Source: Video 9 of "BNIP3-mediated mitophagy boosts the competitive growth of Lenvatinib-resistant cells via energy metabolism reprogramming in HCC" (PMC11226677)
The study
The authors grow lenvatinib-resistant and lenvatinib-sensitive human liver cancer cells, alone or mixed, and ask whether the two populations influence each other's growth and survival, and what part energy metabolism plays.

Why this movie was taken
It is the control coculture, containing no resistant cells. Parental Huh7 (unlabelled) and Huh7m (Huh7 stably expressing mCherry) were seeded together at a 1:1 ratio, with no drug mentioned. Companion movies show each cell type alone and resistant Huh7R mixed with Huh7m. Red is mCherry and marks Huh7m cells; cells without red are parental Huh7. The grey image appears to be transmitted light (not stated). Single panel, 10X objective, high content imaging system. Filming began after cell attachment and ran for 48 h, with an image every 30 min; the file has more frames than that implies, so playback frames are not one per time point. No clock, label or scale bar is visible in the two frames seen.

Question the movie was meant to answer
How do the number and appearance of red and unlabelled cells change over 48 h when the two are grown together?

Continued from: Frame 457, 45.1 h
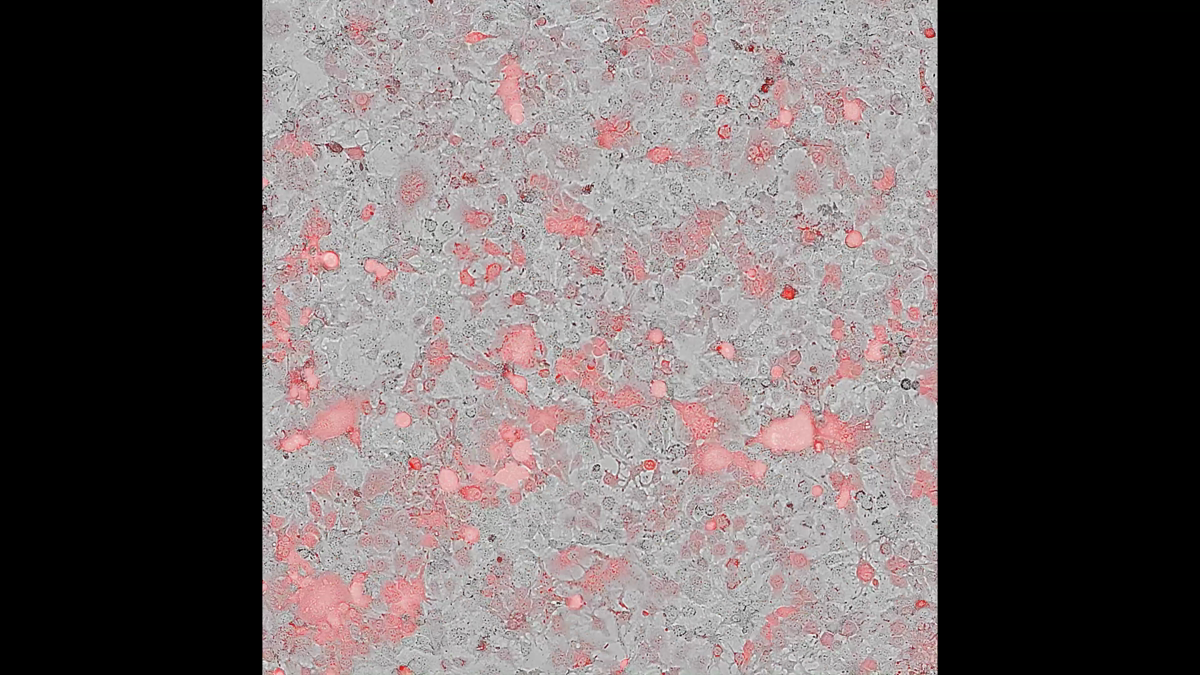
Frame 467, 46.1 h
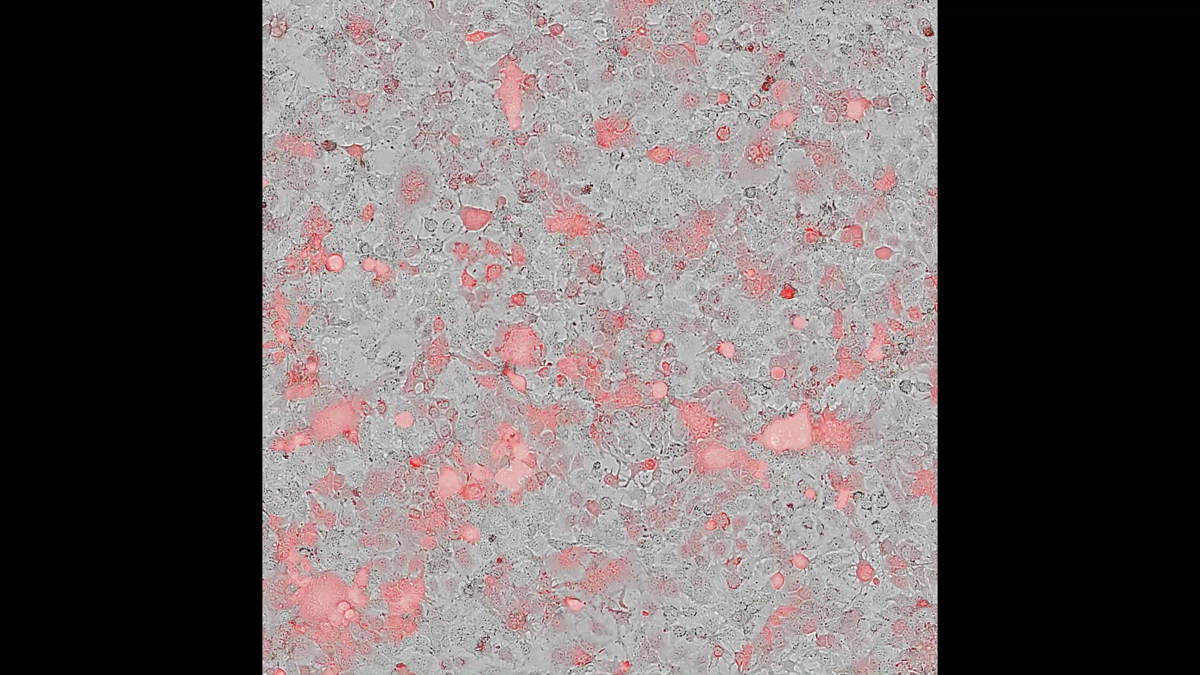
Huh7m cells of all sizes are still turning over through mitosis in the crowded culture. The round Huh7m cell on the right flattens by 45.6 h and is broad and angular at 46.1 h, fitting respreading after division or slippage, while a neighbour becomes a smooth oval by 46.1 h. Several others also round by 46.1 h, singly and near the lower right. Left of centre, a small Huh7m cell is compact at 45.6 h but replaced by a pale, flat patch at 46.1 h, through quick respreading or loss.

At the upper left, a large, pale Huh7m cell pulls into a dense, smooth wedge between 45.9 and 46.1 h. Mitotic entry is plausible, but so is actomyosin contraction. The large oval left of the lower centre becomes more irregular, perhaps starting cleavage.

The unlabelled pair near the right edge loses its dark, rounded form by 46.1 h, making cleavage and respreading likelier there than death. The giant on the right stays contracted. Neither population clearly gains.

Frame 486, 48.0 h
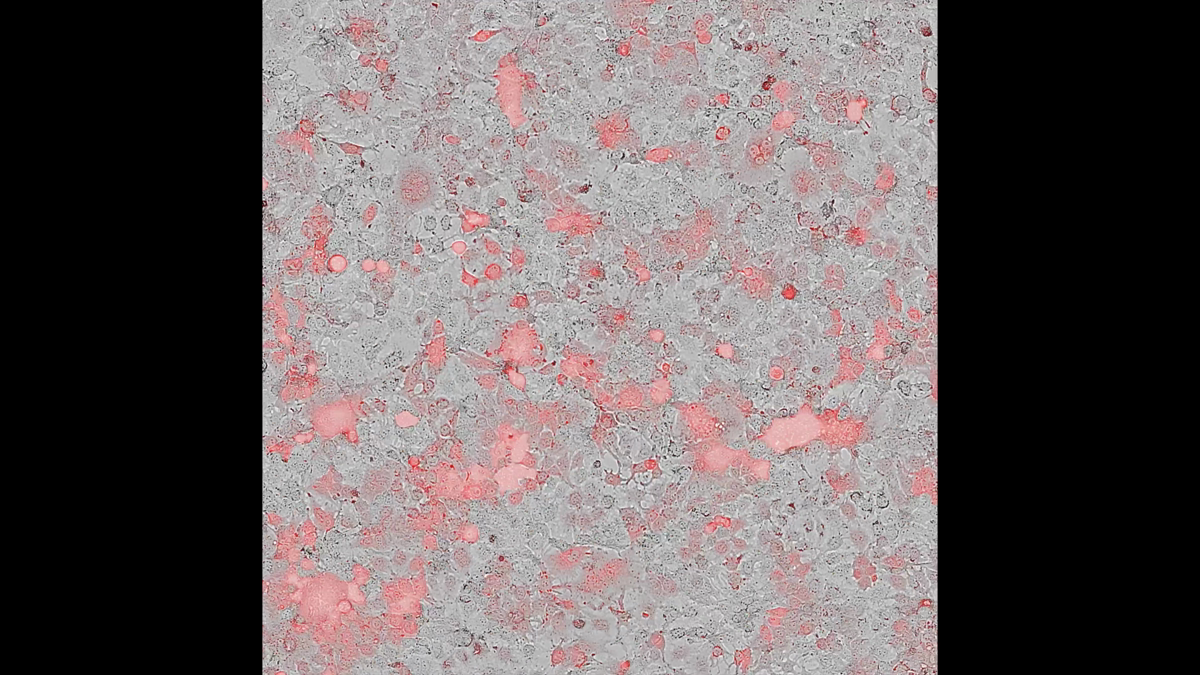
Huh7m cells are still finishing divisions as filming ends, so crowding has not visibly stopped the cycle. The wedge-shaped cell at the upper left becomes a smooth oval by 46.7 h and breaks into lobes by 47.7 h, which supports mitosis over simple contraction. Near the right edge, a Huh7m oval is a pair at 47.1 h and no longer round by 47.7 h, fitting prompt cytokinesis and respreading. Two Huh7m spheres at the lower right flatten by 46.7–47.1 h, while a spiky neighbour opens into a flower-like ring of lobes, plausibly multipolar cleavage, though blebbing is possible.

The giant on the right elongates but stays attached and undivided, making interphase contraction likelier. Another Huh7m sphere appears by 47.1 h, while some spheres left of centre persist.

After 48 h the cells nearly cover the substrate and both populations persist, without mass death. Clearly mCherry-positive area has doubled, from about 17% to 35% of the field, and its share of the cell-covered area has risen from about 23% to 35%. Huh7m is therefore not being displaced by its unlabelled parent, as expected of a neutral control. Faint Huh7m cells still count as unlabelled, and area is not cell number, so the true ratio stays open.

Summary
Parental Huh7 and Huh7m share medium and substrate. Both attach through adhesions, extend actin-driven lamellipodia, round up for mitosis and respread as daughters. At 0 h they were intermingled in comparable numbers, with much bare substrate. Both smoothed their margins within the first hour of visible change, with no net gain in mCherry-covered area, then returned to star shapes. By 12–17 h both had become denser, and ordinary Huh7m cells rounded, cleaved and flattened within about one to two hours. In one half-hour step, 21.5 to 22.0 h, both populations became flat; the same step occurs in the companion dishes. Divisions continued to 48 h, when the layer was nearly confluent.

Large Huh7m cells often stayed round for two to about seven hours. Some then broke into lobes or several bodies, while others respread without visible division, fitting delayed or failed cytokinesis in polyploid cells. Scattered cells fragmented or vanished, probably through low-level death or detachment, without a wave of killing. Nutrient use and metabolism were not visible.

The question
The movie answers partly. Both populations became more numerous, persisted and kept dividing, as the 0, 16.8 and 48 h frames show, so neither was eliminated. Both changed from angular, separate cells to flat cells in a crowded layer, mostly in the step at 22 h.

Huh7m did not lose ground to its parent. Clearly mCherry-positive area rose from about 17% to 35% of the field, and from about 23% to 35% of the cell-covered area. In the companion with Huh7R it rose to about 20%, fell to 16% at the 22 h step and ended at 15%, below its starting 16%, so Huh7m failed to expand there.

It does not establish equal growth. Most of the 48 h layer looks unlabelled, but so does Huh7m grown alone, where only about a third of the covered area passes the same threshold. Lack of visible mCherry therefore does not identify a parental cell. These are areas in one field per condition; counts with a nuclear marker are needed.

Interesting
1. Giant Huh7m cells may re-enter mitosis yet fail to divide. One near the left edge rounded at about 12 h and respread from about 19.4 h undivided, while a lower-centre cell became several bodies by 38.1 h. This could generate aneuploid diversity; in other cells, p53 defects make multipolar mitosis of tetraploid cells more frequent (PMC3208627). Confidence is moderate; fluorescent histone and centrosome imaging with DNA-content measurement would test it.

2. The abrupt change between 21.5 and 22.0 h is probably a plate-wide interruption. In that one step the mCherry pattern alters as much as in 8 to 12 h of ordinary filming, and four companion dishes (Huh7, Huh7m, Huh7R, and Huh7R with Huh7m) jump at the same time point. Handling, fresh medium or an unrecorded gap would fit, and later clock times may be too early. I am confident of the shared step but not of the cause. Time stamps and plate logs would settle it; undisturbed replicates would show how much spreading is biological.

3. mCherry differs greatly between Huh7m cells, and many are nearly invisible even without parental cells present. Thickness explains part of this, since cells look paler once flat; low expression or silencing may explain the rest. I am confident that faint Huh7m cells exist, less so about the reason. Sorted Huh7m could be followed by flow cytometry and a nuclear marker, with genomic PCR for the mCherry insert.

